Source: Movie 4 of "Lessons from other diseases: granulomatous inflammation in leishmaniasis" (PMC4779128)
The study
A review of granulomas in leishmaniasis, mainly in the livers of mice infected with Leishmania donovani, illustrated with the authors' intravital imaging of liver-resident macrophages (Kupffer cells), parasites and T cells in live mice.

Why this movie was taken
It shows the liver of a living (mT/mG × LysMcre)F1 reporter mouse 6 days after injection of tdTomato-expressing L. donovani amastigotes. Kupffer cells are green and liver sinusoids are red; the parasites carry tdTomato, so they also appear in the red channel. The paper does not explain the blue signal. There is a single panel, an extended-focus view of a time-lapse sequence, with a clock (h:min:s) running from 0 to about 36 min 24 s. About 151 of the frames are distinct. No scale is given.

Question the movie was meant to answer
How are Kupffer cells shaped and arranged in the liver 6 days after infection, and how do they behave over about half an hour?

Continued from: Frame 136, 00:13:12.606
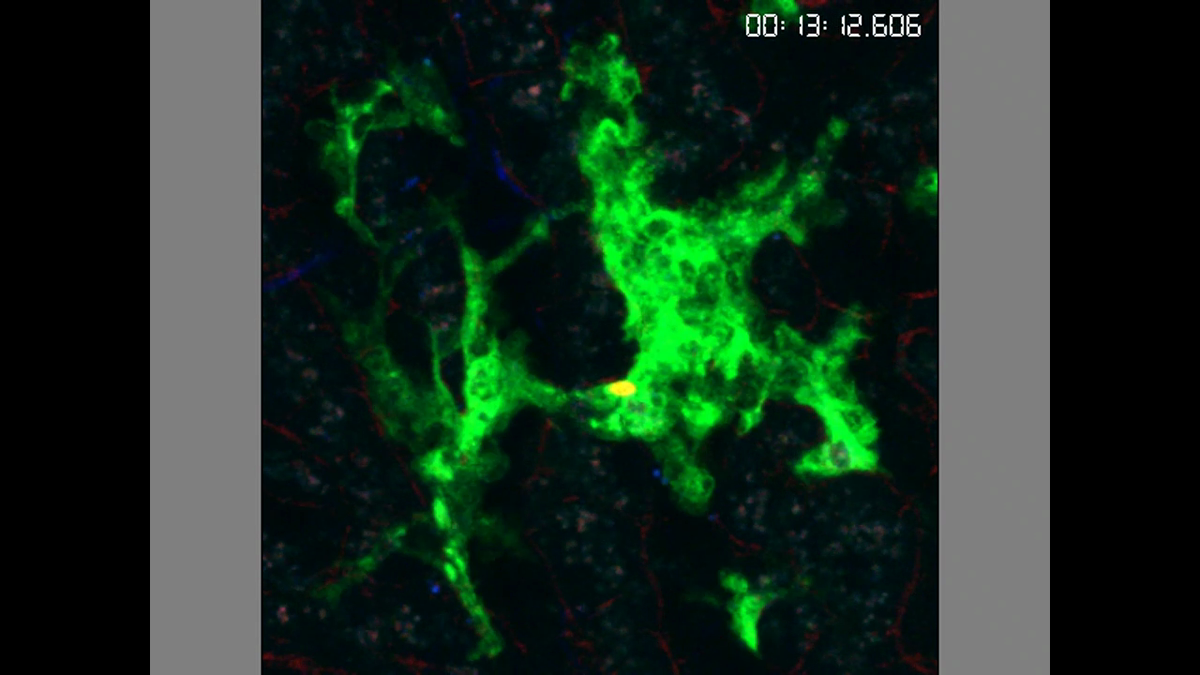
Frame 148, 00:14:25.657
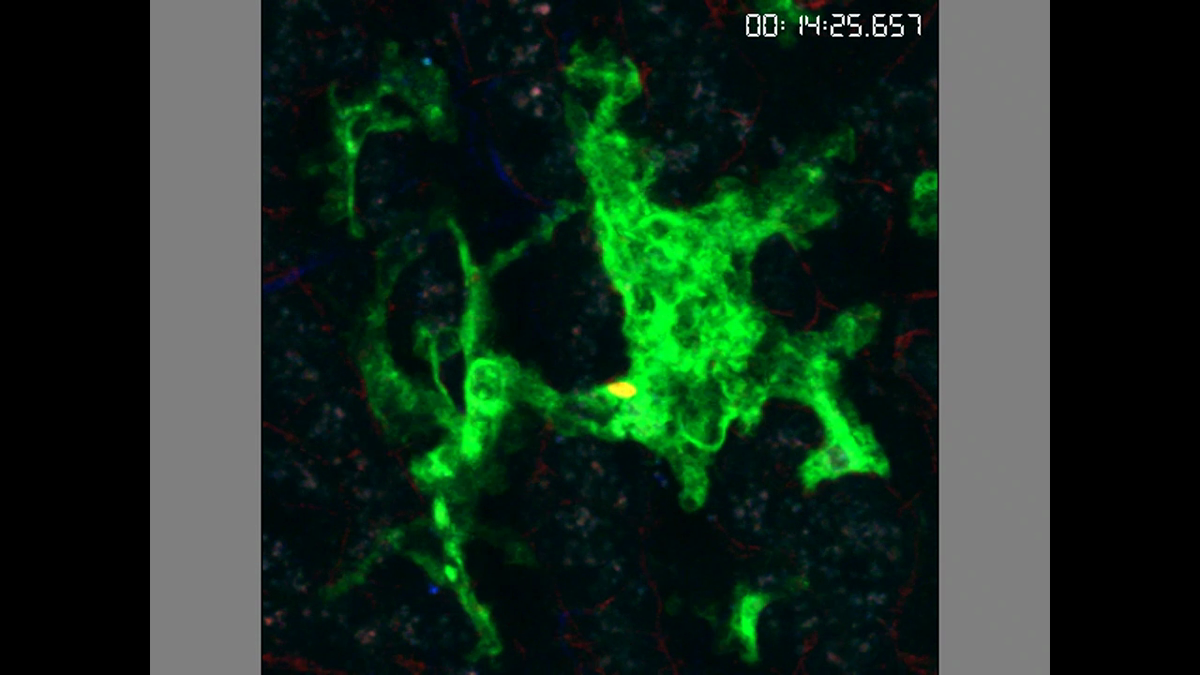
The macrophages complete another quick cycle of withdrawal and approach. The cell above the assembly pulls its lacy foot into a flat edge. A thin strand and a faint veil still cross the space at 13:41, and a clear gap opens only at about 13:56. A thin process crosses again by 14:11 and thickens 15 seconds later into a column that looks continuous with the top of the mass. Re-joining after a gap again favours separate cells touching or overlapping over a stable bridge.

Along the assembly's lower border, the bright folded patch gives way to one broad, GFP-rimmed loop. It starts as a short arc and becomes a smooth U-shaped edge over about 30 seconds, larger than the earlier rings. Membrane stored in folds has probably spread into a rounded veil, though a large cup could look the same.

The upper arm's knobbed finger widens into a paddle-like veil, then begins to narrow, while the lower tongue's hollow tip shrinks. The small isolated cell loses its short lobes. The putative parasite and the arm's probable nucleus stay anchored, so this turnover remains at the cell periphery.

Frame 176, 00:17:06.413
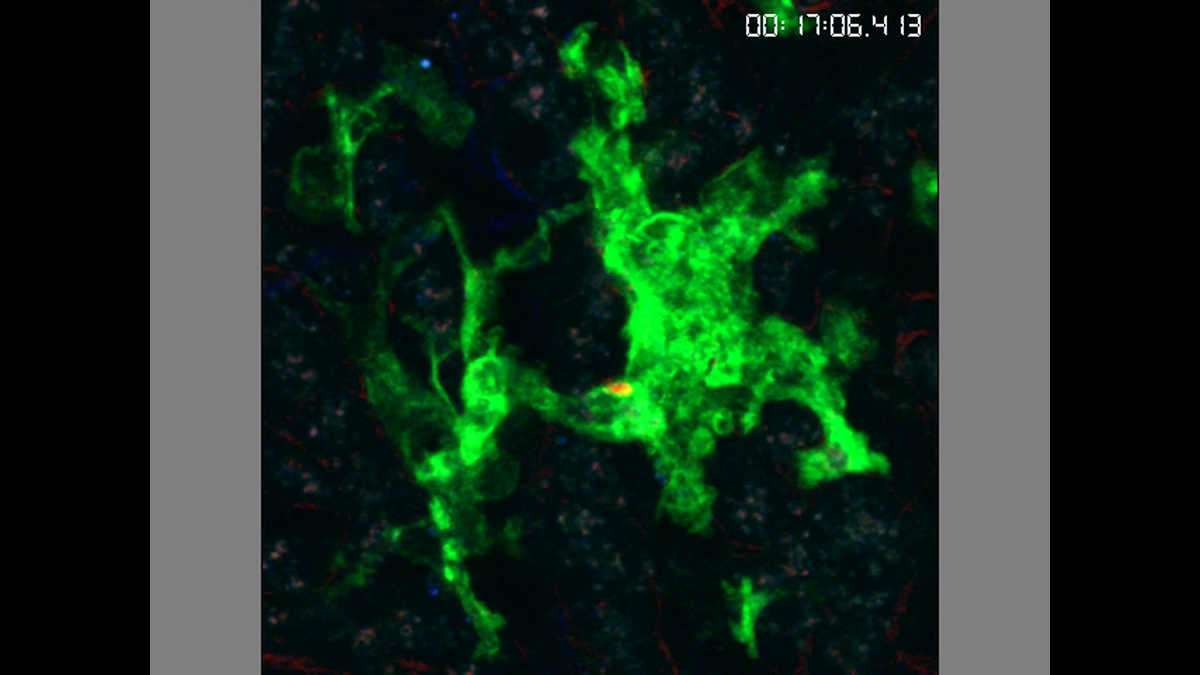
The macrophages recycle the same membrane between loops, folds and sheets. The broad loop on the assembly's lower border shrinks within about 45 seconds and breaks into folds, and several small GFP-rimmed rings appear there by the end. Its lack of stability favours a curled veil, although macropinocytic cups remain possible. The lower tongue does not repeat its hollow tip but spreads downward as a thin, rounded sheet, then thickens into a ruffled lobe.

The assembly and the macrophage above nearly part at about 15:39, rejoin within about 30 seconds, then thin to a narrow link again, consistent with repeated probing. The upper arm forks as a second veil spreads along its flank, while the farthest macrophage unfolds a rounded side veil, largely withdraws it, then extends it again.

The putative parasite stays anchored, but GFP overlap drops at the end, leaving tdTomato dominant. Host membrane over it has probably thinned or shifted in the projection; this does not show escape. A GFP-free slit reopens in the lower mass at the same spot as the one that closed before 12:00, so it is probably a fixed gap that moving membrane covers and uncovers.

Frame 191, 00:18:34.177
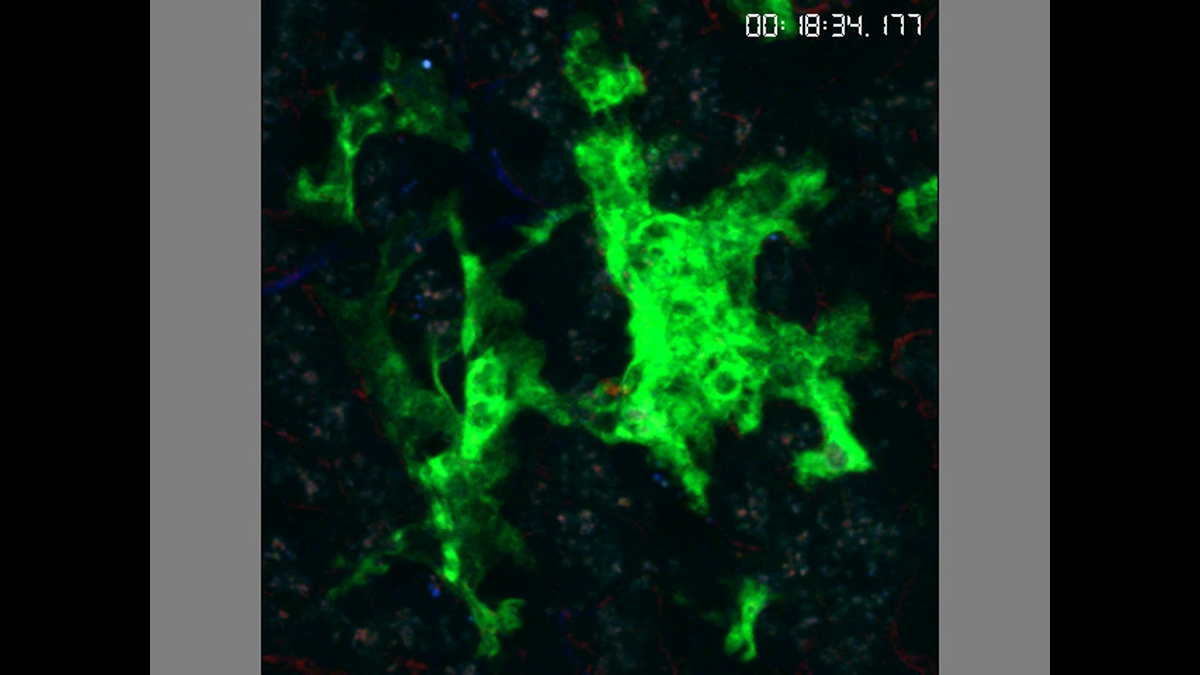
The infected part of the macrophage changes abruptly. From about 16:50 to 18:05 the putative parasite's tdTomato falls from intense to barely visible and turns mottled, then partly returns. The host GFP over it falls in step, and a GFP-poor oval opens in the mass right beside it. The parasite hardly moves sideways, and nothing suggests that the surrounding tissue changes depth at this moment, so the change looks local. The macrophage may have drawn membrane and parasite partly out of the imaged depth, or the parasite may have been damaged. The movie cannot separate these, and the partial return does not exclude damage.

In the lower assembly, folded membrane opens into a wide GFP-rimmed ring within about 45 seconds, then contracts to a smaller, thicker-rimmed one over a similar time. This fits a closing macropinocytic cup better than earlier rings did, though a curling ruffle remains possible. The small slit beside it narrows.

The macrophage above reaches down to the assembly for about 30 seconds, then retracts to thin strands. The lower tongue narrows to a point, and the farthest macrophage collapses its side veil into a thick foot.

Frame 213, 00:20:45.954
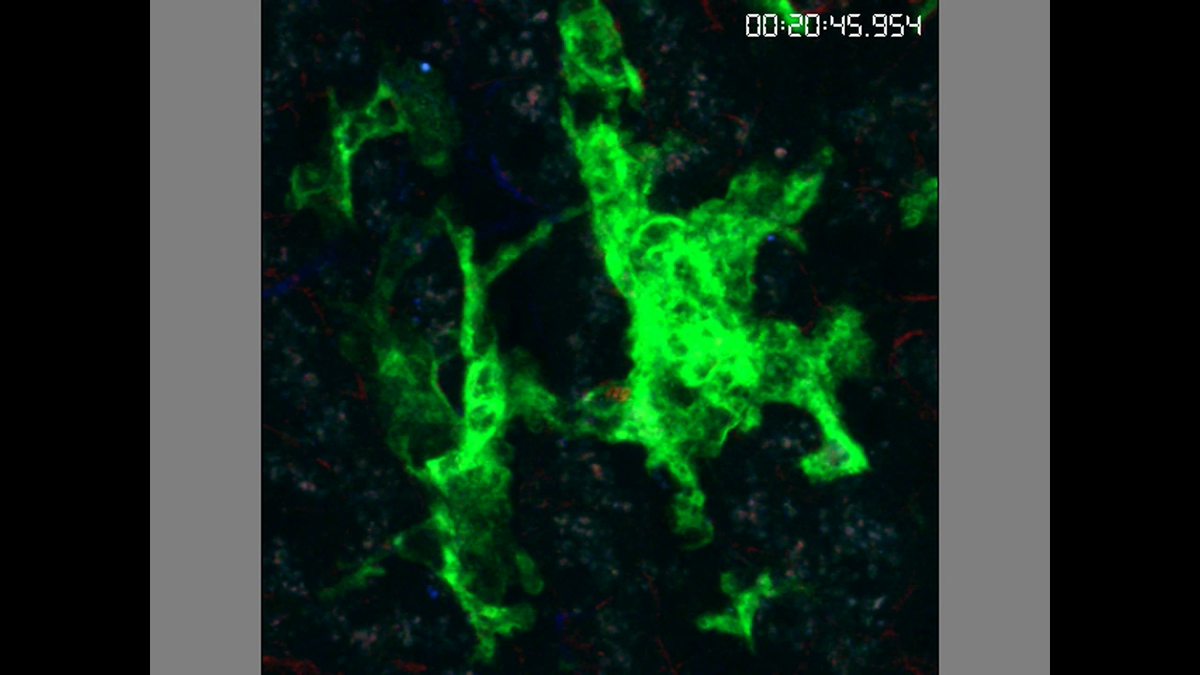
The elongated macrophage on the neighbouring sinusoid spreads strongly. From its lower half it unfolds a broad, thin sheet over the adjoining space, increasing the GFP-positive area there by more than half since about 17:00. Its straight strand toward the mass, present since the first frame, persists. So the cells outside the assembly are also remodelling on a large scale.

The lower ring folds back into the assembly's surface, where it shrinks over about 45 seconds and disappears into a dense GFP-positive patch. From that patch's lower side, a thin, sharp-rimmed veil then spreads. The ring's closure still fits a macropinocytic cup, but no separate vesicle is visible afterwards, so a collapsing ruffle remains equally possible. In contrast, a smooth arc near the top of the mass keeps the place it has had from the start, perhaps a cell boundary or the margin of a nucleus.

The macrophage above joins the mass in a broad column for most of a minute, then pulls away. The lower tongue forms another looped tip, and the small isolated cell sprouts several arms.

The putative parasite's tdTomato stays dim and mottled, rising and falling between time points without regaining its earlier brightness. Depth changes or damage could both explain this.

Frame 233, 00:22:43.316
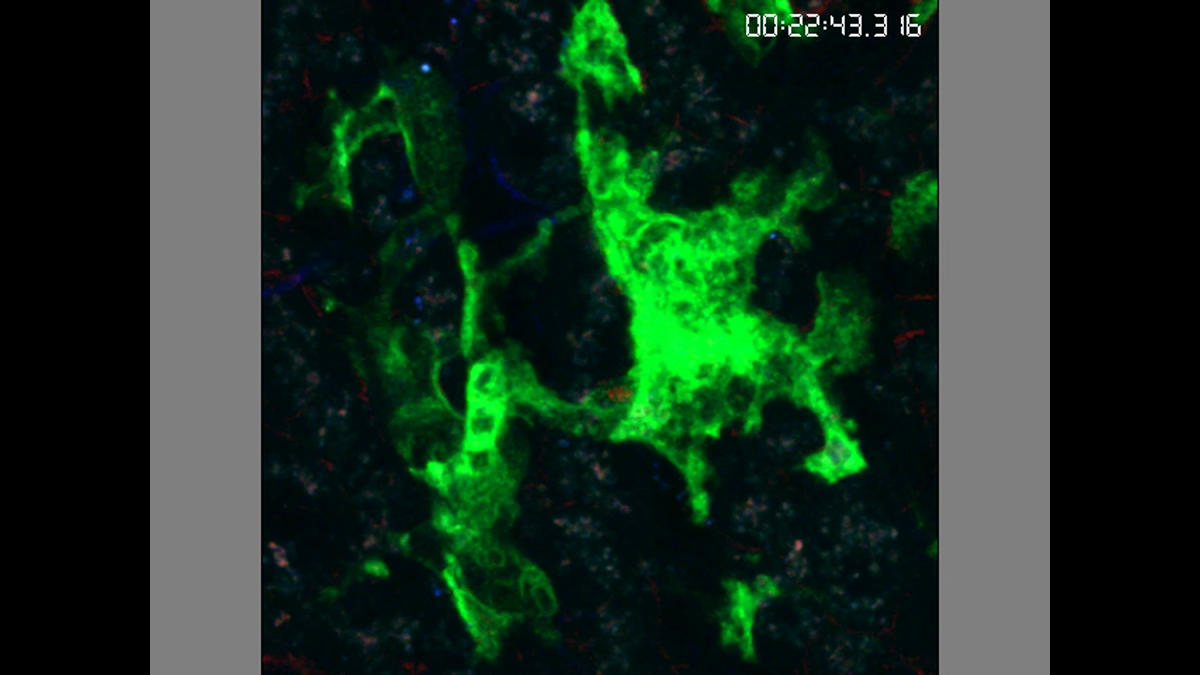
The macrophages outside the assembly keep enlarging their thin sheets. The elongated cell's lower sheet rounds into looped lobes along its flank, and the farthest macrophage lengthens a smooth lobe that tapers downward until, at about 22:30, its tip lies close to the top of the elongated cell. Neighbours therefore probe one another as well as the mass. The elongated cell's two older links to the mass also persist: the straight strand, which thickens into a knob partway along and then evens out, and the band below the putative parasite. Both have been present, thicker or thinner, since the first frame, so they are long-lived processes in which membrane moves. Contact remains unproved in projection.

The sharp-rimmed veil on the lower border collapses into jagged folds within about 30 seconds, and the assembly's centre then becomes more uniformly GFP-dense. Withdrawn membrane may be piling up there, although cells overlapping in depth would look similar. The outer arm smooths its ruffled lobe into a broad sheet, and the lower tongue loses its loop and thins to a stalk.

The cell above regains a thin link to the mass. The parasite signal keeps flickering in place at a low level.

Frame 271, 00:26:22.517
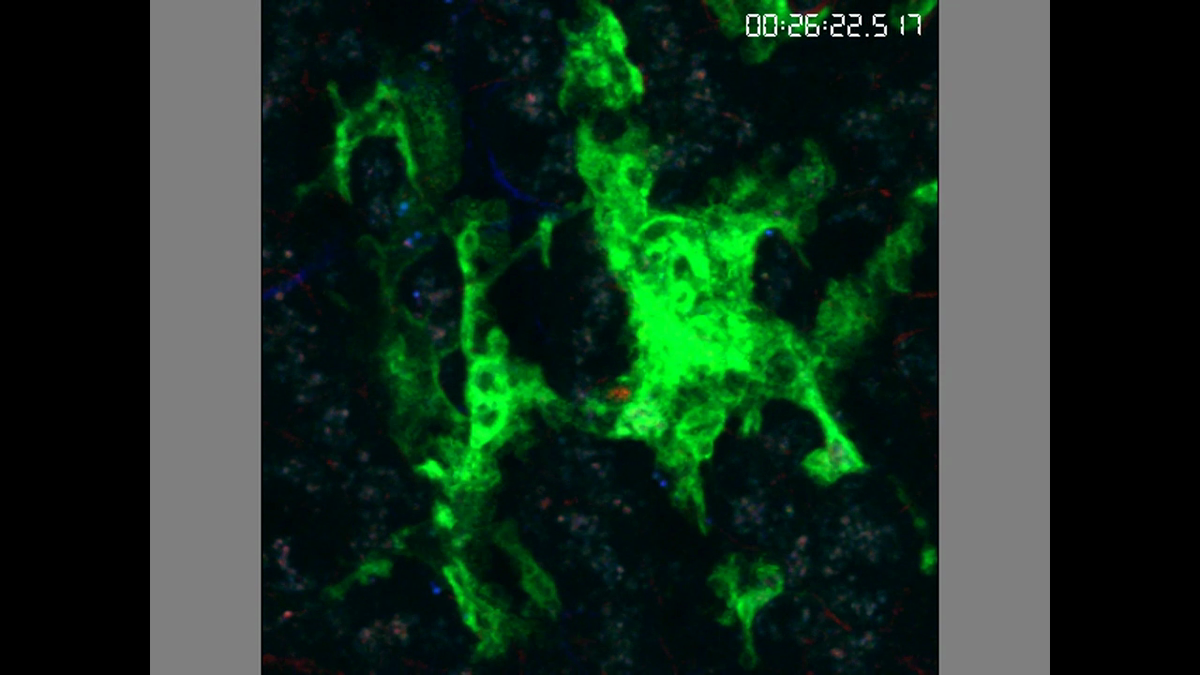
A round GFP-positive cell passes by the outer arm: it is there, bright, at 23:27, and absent 15 seconds before and after. Its rim encloses dark lobes, like the visitor at 3:12. It is probably a neutrophil or monocyte carried or crawling through the sinusoid, so some GFP here belongs to mobile leukocytes rather than resident macrophages.

Beyond the outer arm, in the last 45 seconds, a macrophage pushes a long process inward while the arm's rounded sheet lengthens outward, until the two look nearly continuous. Movement from both sides suggests probing of a shared sinusoid, though contact is unproved. Elsewhere links weaken: the band to the base of the mass becomes patchy, and the straight strand ends in a bent knob with only a faint tether. The cell above keeps tenuous links, then a clear gap opens.

The lower tongue thins to a spike for over a minute, then broadens within about 45 seconds into a ruffled lobe. The dense centre opens small GFP-poor holes beneath the still-fixed smooth arc, so its uniformity was temporary. Two rounded GFP-poor bodies persist in the elongated cell, possibly nuclei or large vacuoles. The parasite signal flickers in place.

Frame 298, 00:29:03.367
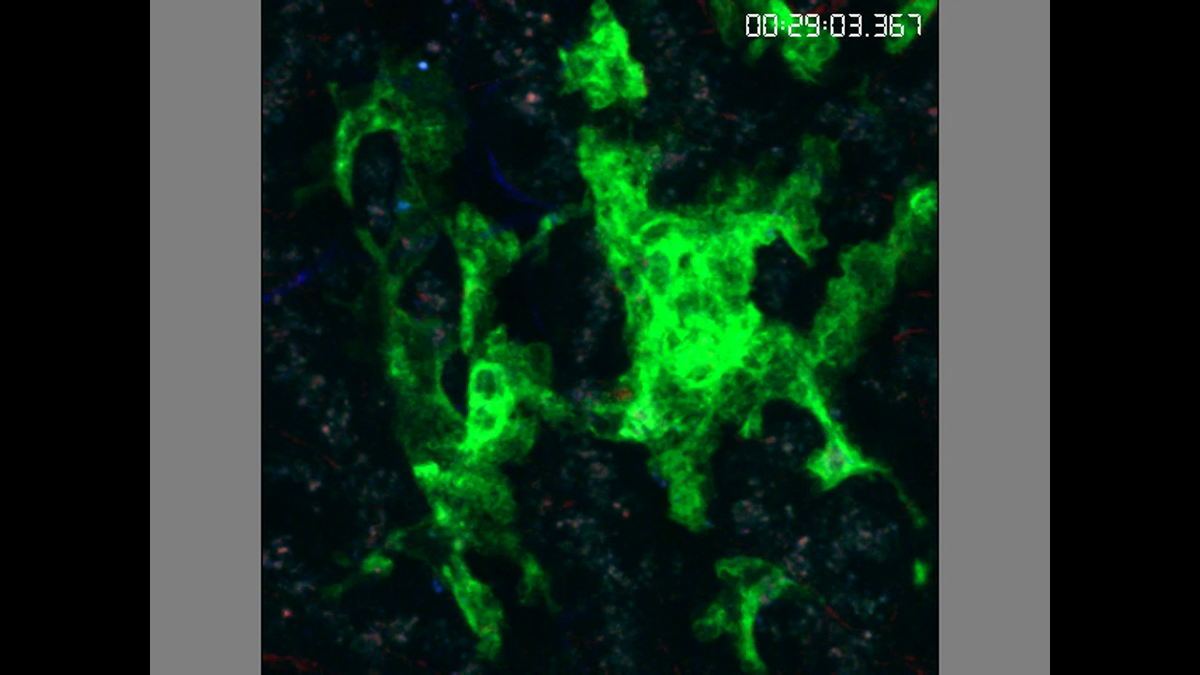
The macrophages renew some links while others lapse. The elongated cell on the neighbouring sinusoid loses the lower part of its straight strand, and its upper lobe spreads into a new bridge that looks continuous with the mass within about 75 seconds. Lower down, the same cell unfolds a thin, rounded veil facing the mass, and the patchy band beneath the putative parasite persists. Contact remains unproved. The cell above nearly rejoins the mass, then a clear gap opens again.

The dense centre thins over the last minute, revealing several rounded, GFP-poor profiles beneath the fixed arc. Some may be nuclei, which would support an assembly of several cells, but vacuoles and gaps between folds are also possible. The elongated cell's two rounded bodies stay put, making nuclei more likely there.

The outer arm swaps its lobe for a slender finger along the sinusoid, while the lower tongue's spike thickens into a blunt lobe. The putative parasite's tdTomato dims again in place.

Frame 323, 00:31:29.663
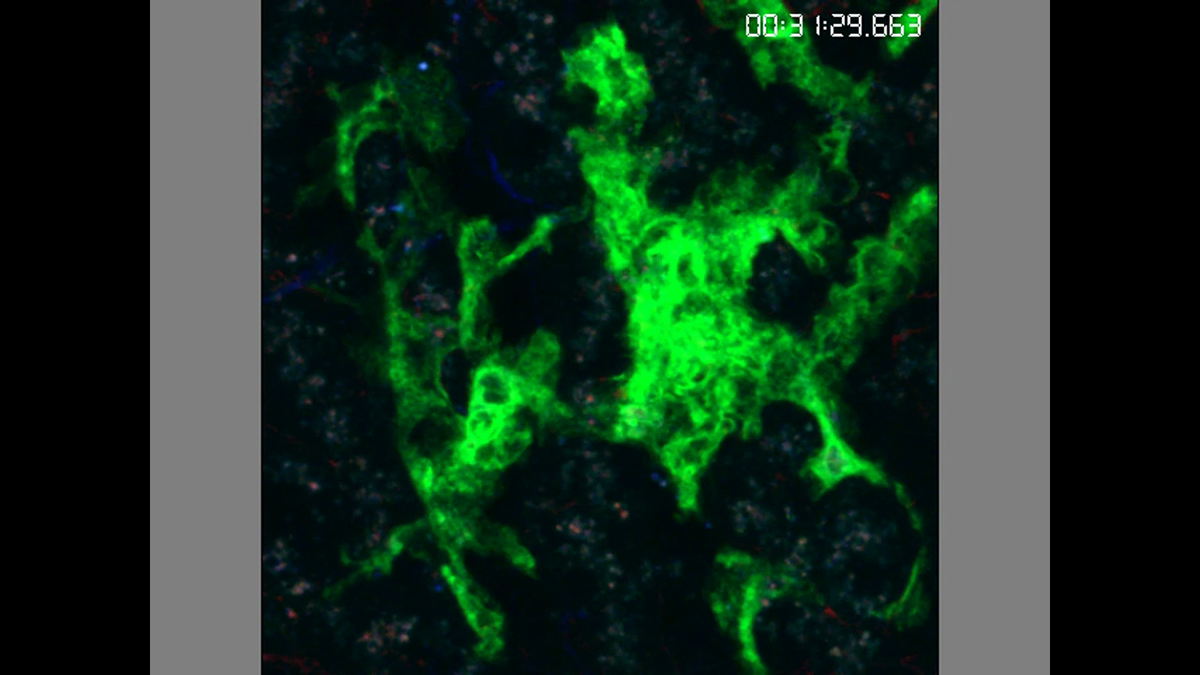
The macrophages extend processes into the space beyond the upper arm from both sides. The arm acts first: by about 29:33 it raises a lobe outward, which opens into a rounded veil at 29:47. The veil's rim then thickens into a separate-looking strand by 30:31. A macrophage farther out lowers a short tip toward this strand at the same time, and by 31:30 tip and strand look almost joined, with GFP-rimmed loops between. The strand therefore probably began as membrane of the arm itself, although the projection hides its owner. Beyond the outer arm, an isolated GFP-positive patch lengthens into a curved process. With the arm's finger it almost encircles a dim profile, probably one or more hepatocytes, as expected of cells following shared sinusoids.

The cell above rejoins the mass by about 30:15, first by a curved strand and then a broad column, which is thinning by the end. The elongated cell's bridge narrows to a rod with a faint tip; contact remains unproved.

The assembly's lower border unfolds from a dense patch into curled strands, while the lower tongue tapers. The smooth arc and the arm's probable nucleus hold their places. The putative parasite's tdTomato still flickers at a low level in place.

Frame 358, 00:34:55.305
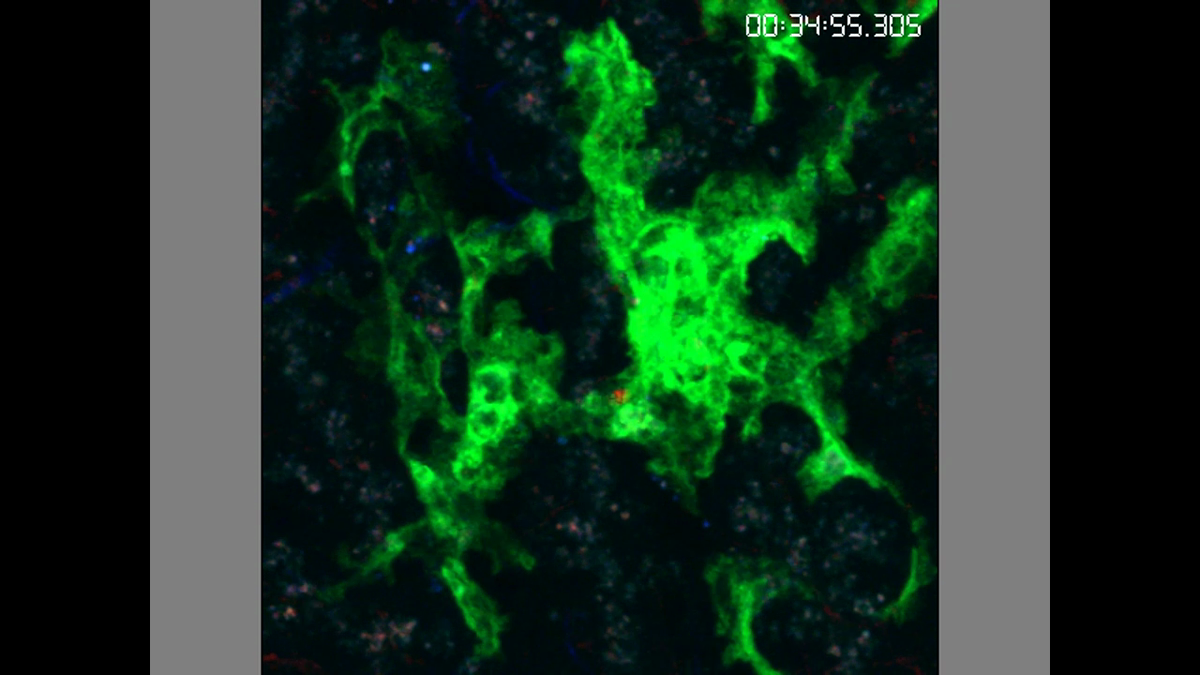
The macrophages hold one link longer than most earlier ones. The neck between the assembly and the cell above has narrowed but not opened since it re-formed at about 30:02; it is still narrow at 32:28, becomes a broad column by 33:12 and stays broad to the end. Nearly five minutes without a gap would fit a steadier contact, though overlap in depth is not excluded. The strand beyond the upper arm first looks continuous with the macrophage farther out, then with the arm, while its connection to the far cell thins to an apparent gap. This again fits membrane that belongs to the arm, or a process that changed depth.

Elsewhere membrane retracts. The curled strands and tongue on the lower border give way to a dim, thin sheet, and the elongated cell's rod shortens to a ruffled, blunt end with a faint tether.

The putative parasite's tdTomato stays in place and remains variable, brighter at about 32:14 and 34:11 and dimmer between. It never regains its early intensity, so neither depth shift nor damage is excluded. The smooth arc and probable nuclei also stay anchored.

